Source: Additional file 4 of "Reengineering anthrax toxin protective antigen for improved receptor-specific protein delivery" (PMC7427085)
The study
The authors re-engineer protective antigen (PA), the pore-forming part of anthrax toxin, to carry proteins into the cytosol of chosen cells, and compare PA variants directed to the surface receptor EpCAM by a fused binding protein, the DARPin Ac2.

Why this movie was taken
It is one of a set following cells with different PA variants. Here Flp-In 293 cells stably overexpressing EpCAM and BirA are incubated with PAm-Ac2: PA mutated so that it no longer binds its own receptors, fused to Ac2. No toxic cargo is added. Red is propidium iodide, which stains cells with permeable membranes (a marker of cell death). Green is LFN-eGFP, a fluorescent protein that binds PA. Both were added with the PA right before imaging. PA is given as 100 nM in the results but 50 nM in the methods. Single panel, fluorescence over a transmitted-light image, 10x objective, 37 °C. 85 frames; the printed clock runs from 0:00:00 to 18:03:43 (h:min:s), about 13 min per frame on average. Scale bar 200 µm.

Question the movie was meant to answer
Do propidium iodide staining and the appearance of the cells change during incubation with this PA variant, and if so, when?

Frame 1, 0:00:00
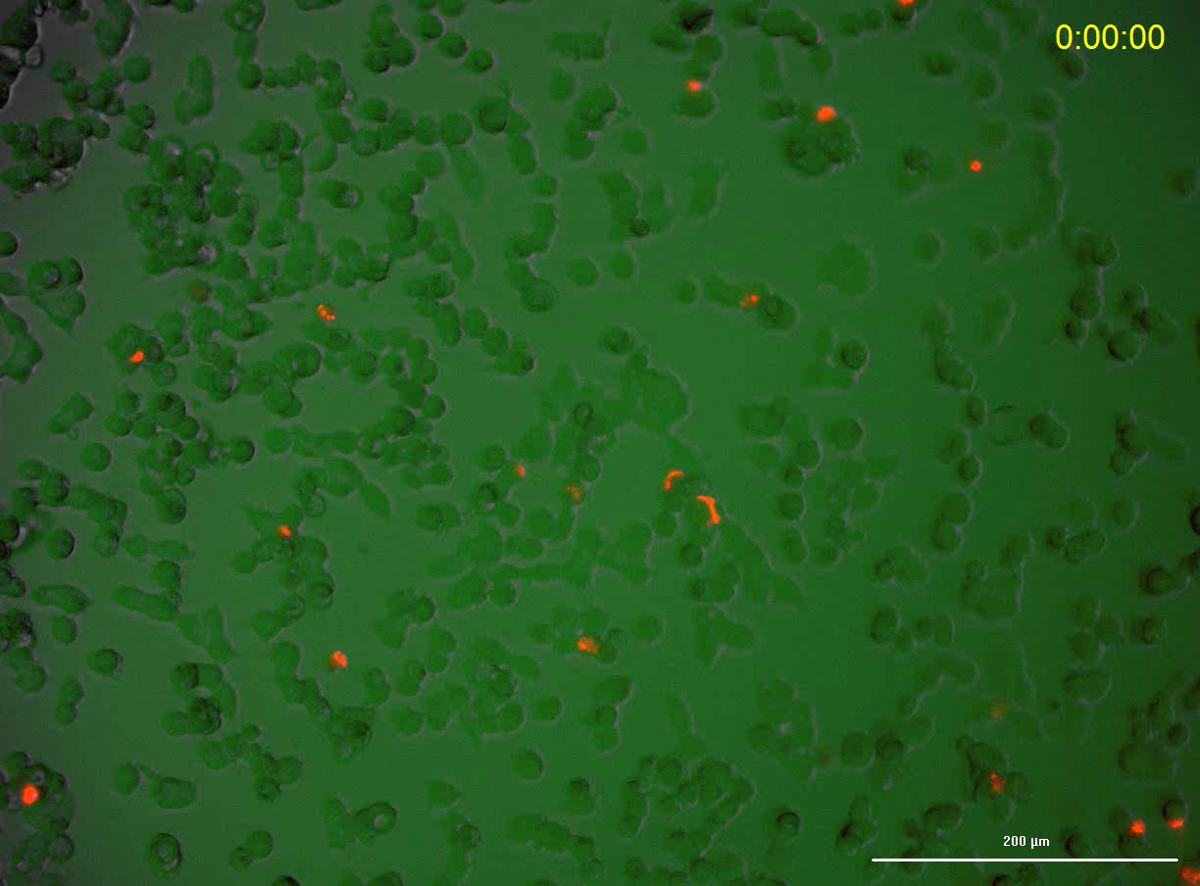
These are human embryonic kidney-derived 293 cells displaying excess EpCAM, an adhesion protein that here serves as a docking site for PAm-Ac2. The mutated PA cannot use its own receptors, so Ac2 should tether it to EpCAM. From work on native PA, furin-type proteases then clip the bound protein, and the remaining fragments assemble into a ring-shaped prepore that can bind LFN-eGFP. The complex is endocytosed, and endosomal acid turns the prepore into a membrane-spanning channel that passes cargo to the cytosol. LFN-eGFP has no toxic enzyme, so the experiment asks whether the delivery machinery itself, perhaps by forming pores in the wrong membrane, harms cells.

At the start most cells still have intact membranes: only about twenty spots of propidium iodide stand out among several hundred cells. Some are compact and others fragmented, probably nuclei or debris from cells that died before PA could act. The living cells are rounded or short and spindly, in loose clusters with open space between them, as 293 cells often are when weakly spread. LFN-eGFP signal is diffuse across medium and cells, with no clear membrane rims or internal puncta, so most is probably still free in solution. At this magnification, early surface binding could go unseen.

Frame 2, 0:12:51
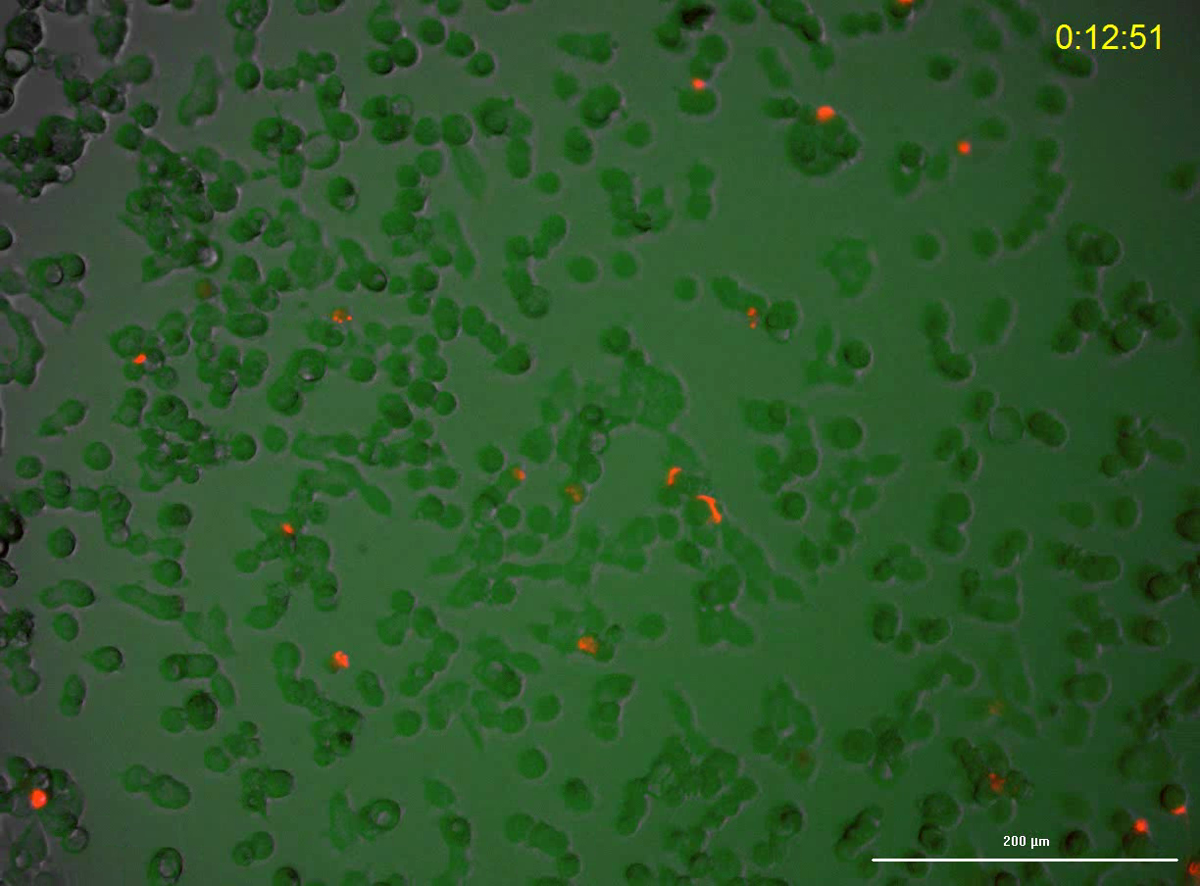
The cells keep their membranes intact through the first 13 minutes: the propidium iodide-positive bodies are essentially the same set as before, with no convincing new one. Several have drifted by up to about a cell diameter, which fits loosely attached dead cells or fragments. If PAm-Ac2 is already opening pores at the surface, they are not yet admitting enough dye to stain nuclei visibly. That is unsurprising, since binding, protease clipping and ring assembly all have to come first.

The living cells shift and change outline slightly. A few short, elongated ones look rounder, but many spindly and spread cells persist, so this is probably ordinary movement of weakly attached 293 cells rather than a toxic response.

The cells stand out more strongly against the medium in LFN-eGFP, which could be early binding through EpCAM-held PA. However, no rims or puncta are resolved, and the transmitted-light background also changed, so binding remains unproven.

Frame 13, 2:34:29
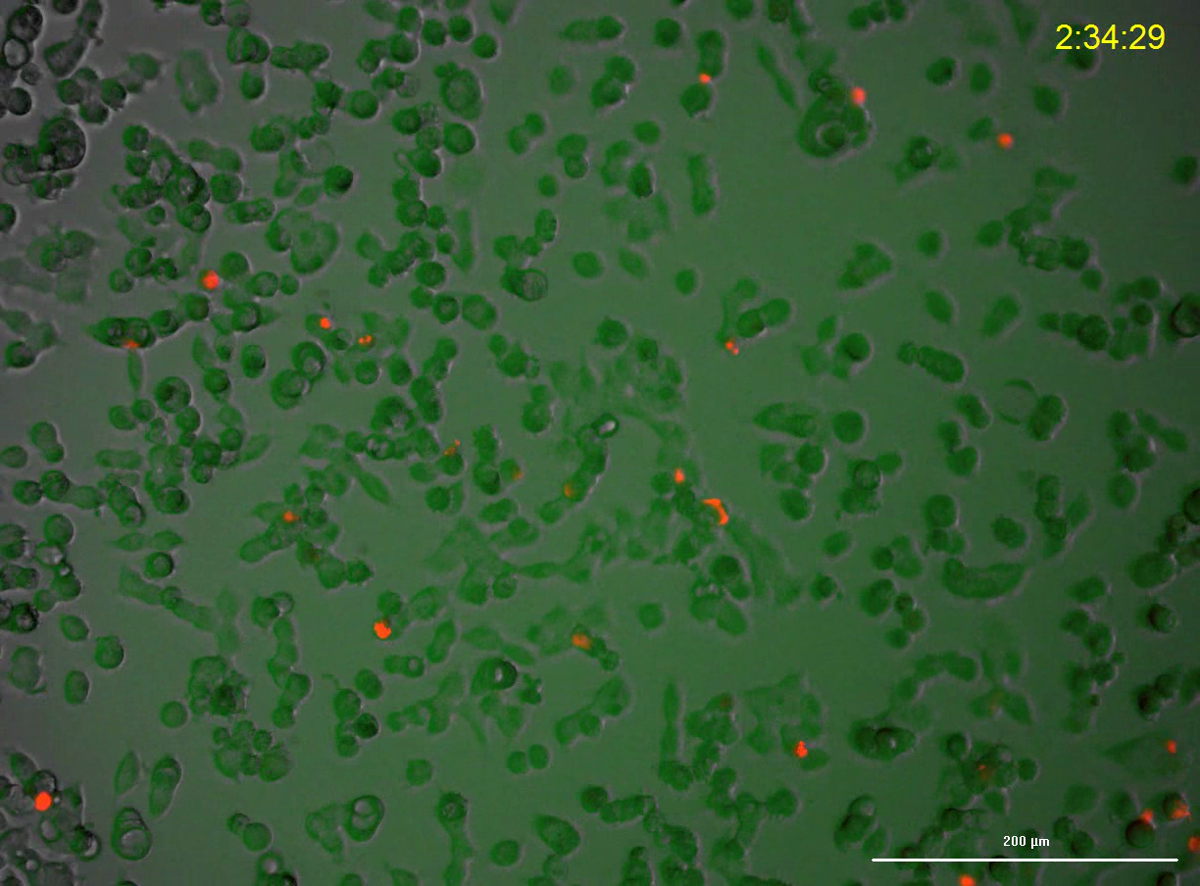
The population is still holding its plasma membranes closed after two and a half hours, with only a few isolated cells or fragments gaining propidium iodide. One rounded body, already faint at 13 minutes, brightened gradually over about two hours. That could be a slow leak, or a dead cell settling into focus; an abrupt rupture would probably stain it within a frame or two. A small body nearby became visible by about one hour, and a few others appeared elsewhere, while some older ones dimmed. This scatter resembles background death, with no wave of permeabilization among neighbours.

Most cells keep moving, and spread or spindly shapes persist. More cells seem to contain large, round, clear compartments, perhaps swollen endosomes where PA could be acting, but cell-in-cell arrangements, blebs or focus could look the same.

LFN-eGFP still forms no resolved rims or puncta, and its contrast in cells has not clearly grown, so early binding remains unsupported.

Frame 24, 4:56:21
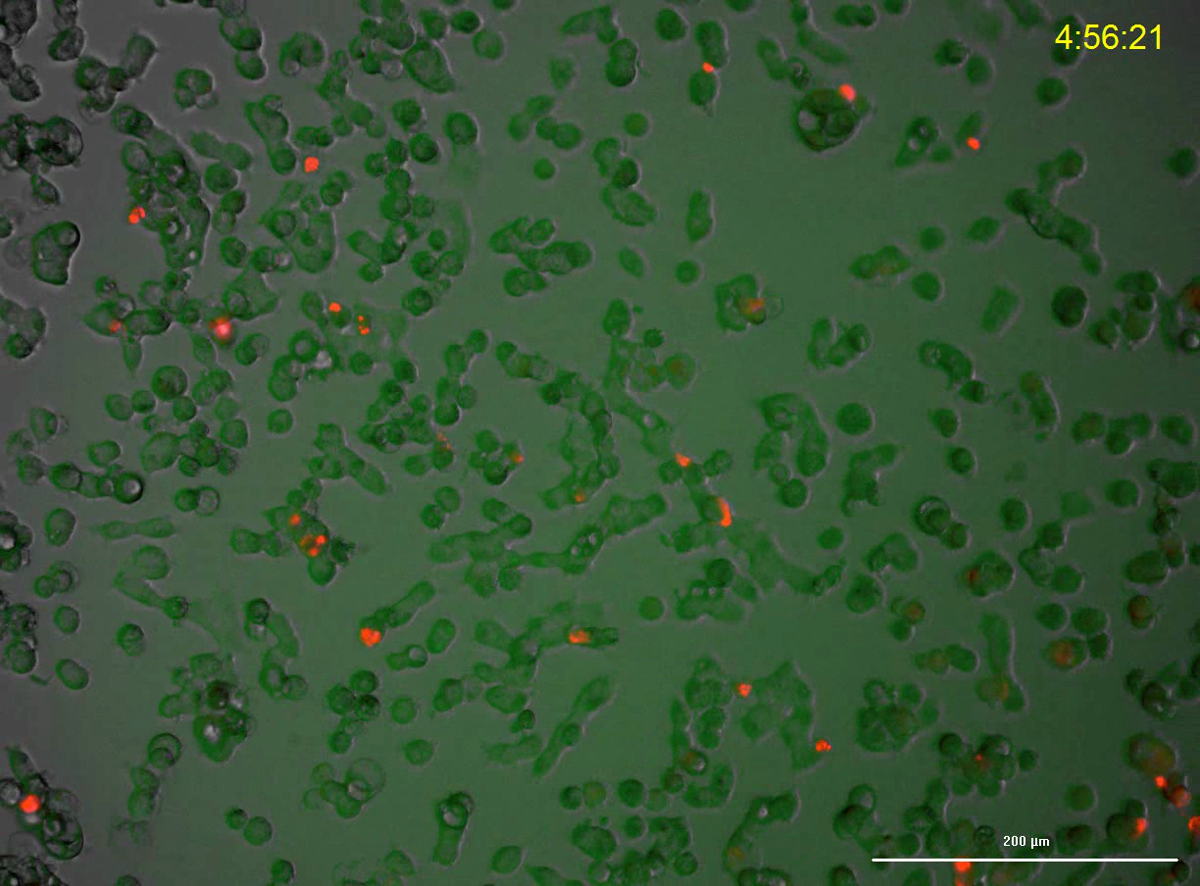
A few cells are now starting to take up propidium iodide weakly, while most still exclude it. Besides compact bright bodies, which appear one at a time (one beside a cell clump by about 3:50, another within a cluster by 4:30), a scatter of rounded cells has gained a faint, diffuse signal across much of the cell body, mostly from about four hours on and mainly on the side away from the densest clusters. These cells keep their outlines, so the dye is probably leaking in slowly rather than through sudden rupture. PA pores in the plasma membrane could do this, but so could early ordinary death, endocytosed dye or dead material out of focus.

Neighbouring cells are also gathering into chains and tighter clumps, leaving clearer gaps. EpCAM mediates cell adhesion, but 293 cells clump anyway, and the elongated chains show that many still adhere and move.

LFN-eGFP still resolves no rims or puncta, so the leaky cells cannot yet be tied to bound PA.

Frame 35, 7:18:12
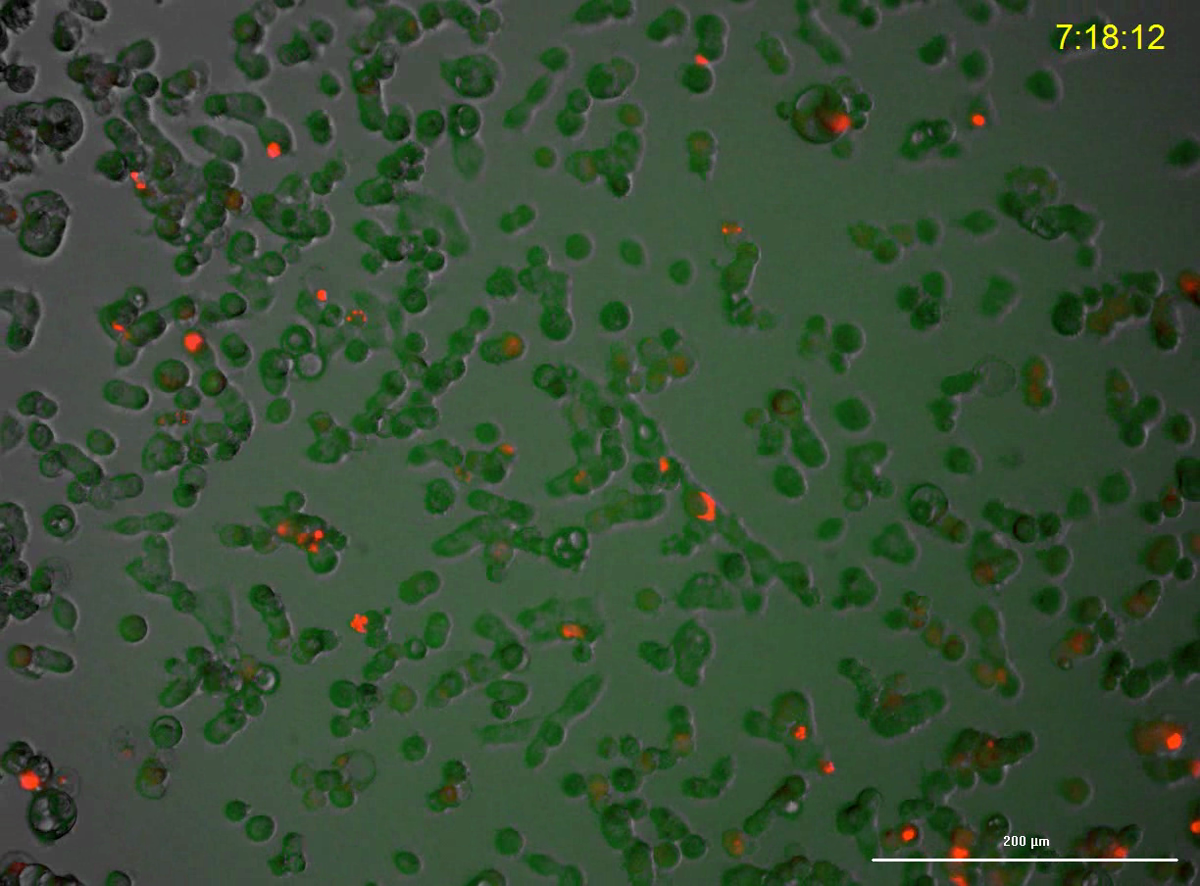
More cells are now leaking slowly, and the leak is no longer largely confined to the sparser side: rounded cells within the crowded region also take up propidium iodide. Two neighbouring cells there turn faintly positive between about 5:00 and 5:50, yet remain whole and only dimly stained at 7:18. That persistence favours limited dye entry over abrupt rupture and makes passing, out-of-focus debris less likely, though endocytosed dye remains possible. A few brighter bodies also appear, but most cells still exclude the dye.

Several clusters now carry large, pale, thin-walled blisters, and more cells look rounded. Water entering as ion balance fails could lift the membrane this way, as could ordinary death-associated blebbing. In other work, native receptors hold the PA prepore back until acid triggers it; PA held only by Ac2 may lack that restraint and insert at the surface. That is a guess, since LFN-eGFP still shows no resolved rims or puncta.

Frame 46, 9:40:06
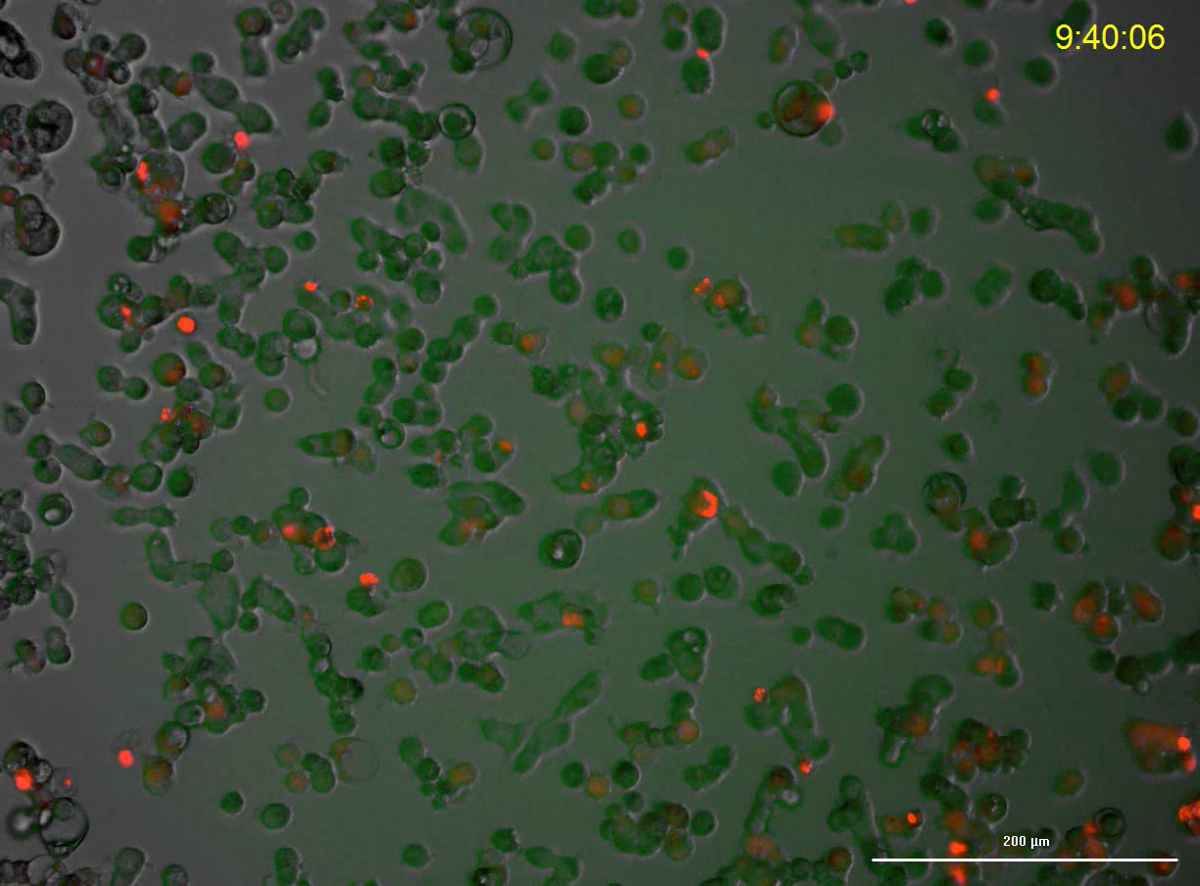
The population keeps leaking in a staggered way: more cells admit some propidium iodide, yet most still exclude it, and there is no synchronous collapse. Leaks can also open fast. One cell beside older fragments is part of an elongated, unstained group at 7:18, and by 7:31 it is round and stained throughout, then stays whole. Its barrier failed within a single 13-minute step, unlike several cells already dim at 7:18, which remain whole and only moderately stained more than two hours later and fit limited entry better than rupture. In many of them the dye fills only part of the cell, which could be nucleus or an internal compartment, so endocytosed dye is not excluded.

One clump on the crowded side worsens quickly: a faint signal at about 8:48 strengthens by 9:14, and by 9:40 a large swollen body is stained. Its membrane may be failing faster, perhaps after osmotic swelling.

The long central chain pulls apart by about 8:00 into a compact clump and shorter pieces, so some cells are losing their extended contacts, through toxicity or simply weak attachment. LFN-eGFP dims in the medium but marks no rims or puncta, leaving surface PA pores a guess.

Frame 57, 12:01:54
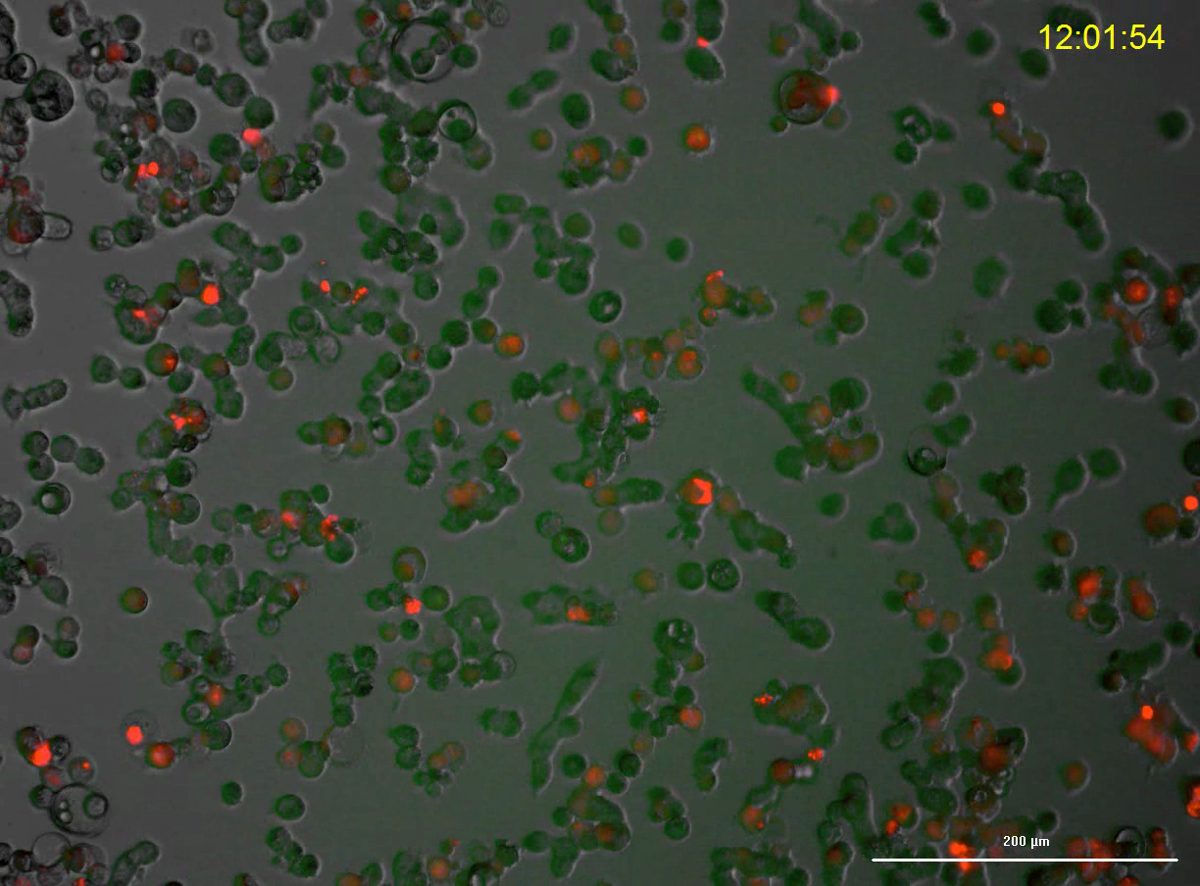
The cells are continuing a slow, staggered loss of membrane integrity, with existing leaks deepening as well as some new ones appearing. One dimly stained pair, or cell with a large bleb, in open space shows this: its propidium iodide signal steps up by 9:52, keeps rising until about 11:20 and then levels off as it becomes a compact, rounded, clearly stained body. This course of about an hour and a half fits a persistent leak that repair cannot offset, eventually exposing the nucleus. PA pores could cause it, but so could slow death after detachment. Most cells still exclude the dye.

Not every bright body is a new death: on the crowded side, an already stained one simply drifts against a cluster by 10:05 and stays there.

Rounding also progresses as short chains break into round cells, although a few spindly cells persist. A swollen clump pushes out a clear blister by 11:10 that remains at 12:01, longer than a typical apoptotic bleb, so osmotic swelling is plausible. LFN-eGFP again resolves no rims or puncta, so surface pores remain unproven.

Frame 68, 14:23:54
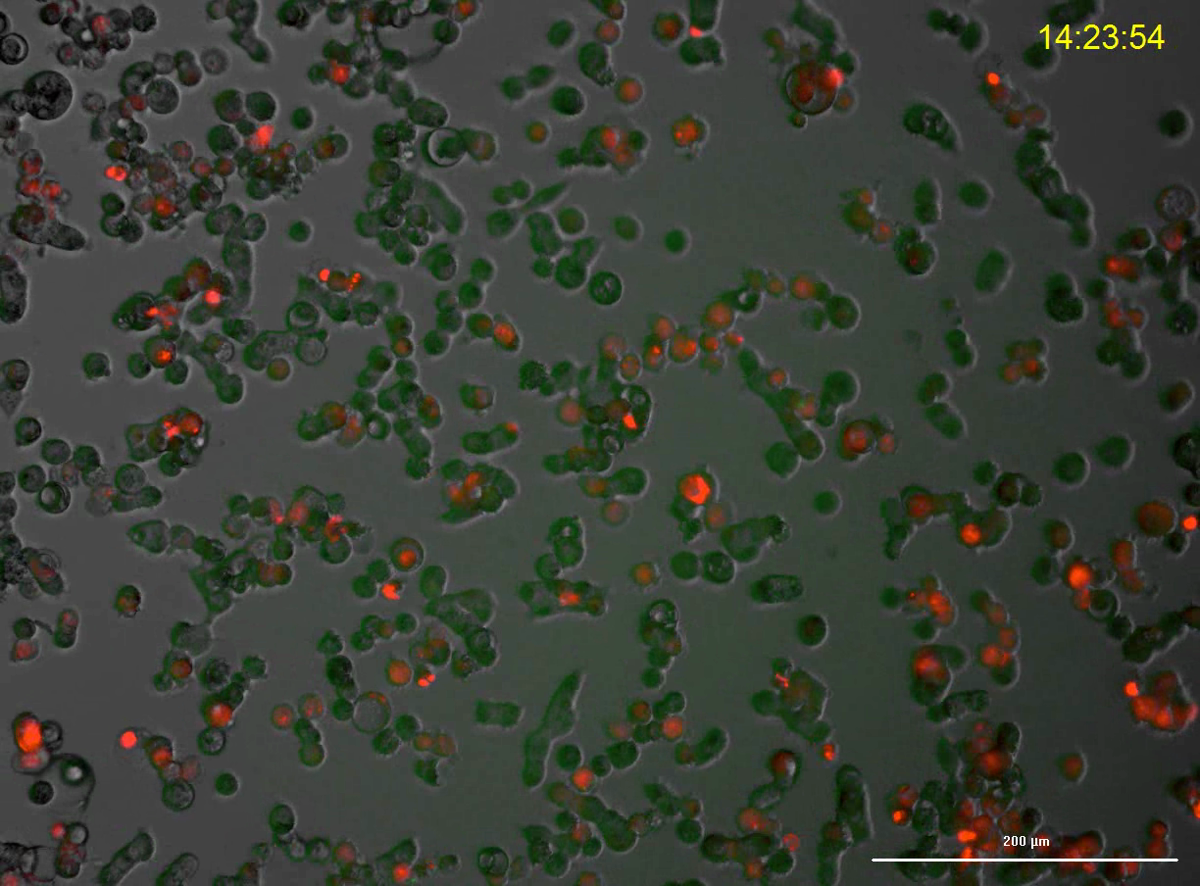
The cells keep losing their barrier one by one, and partial leaks are increasingly becoming full staining, with the first clear breakup. In a clump on the sparser side, two diffusely stained bodies grow more compact and by about 12:53 are distinct round cells. Their fates then differ: one stays round and brightens, while the other turns ragged from about 13:06 and is split into lobes by 13:58, as a dying cell fragmenting would be. A nearby cell fills gradually from about 12:27. Another, dim within a chain at 12:01, rounds, separates by 13:45 and shows a brighter core inside a paler stained body. That suggests a condensed nucleus in a swollen cell, though focus could contribute.

The pace still varies: one isolated round cell stays whole and gains dye only slightly, and a long spindly cell or pair remains spread and essentially unstained. Such differences could reflect unequal EpCAM, PA processing or membrane repair, or simply unequal health.

Some neighbouring groups also join into longer strings containing several leaky cells, so chain breakup is not a one-way sign of toxicity. LFN-eGFP dims further in the medium without resolved rims or puncta, leaving PA pores the plausible but undemonstrated cause.

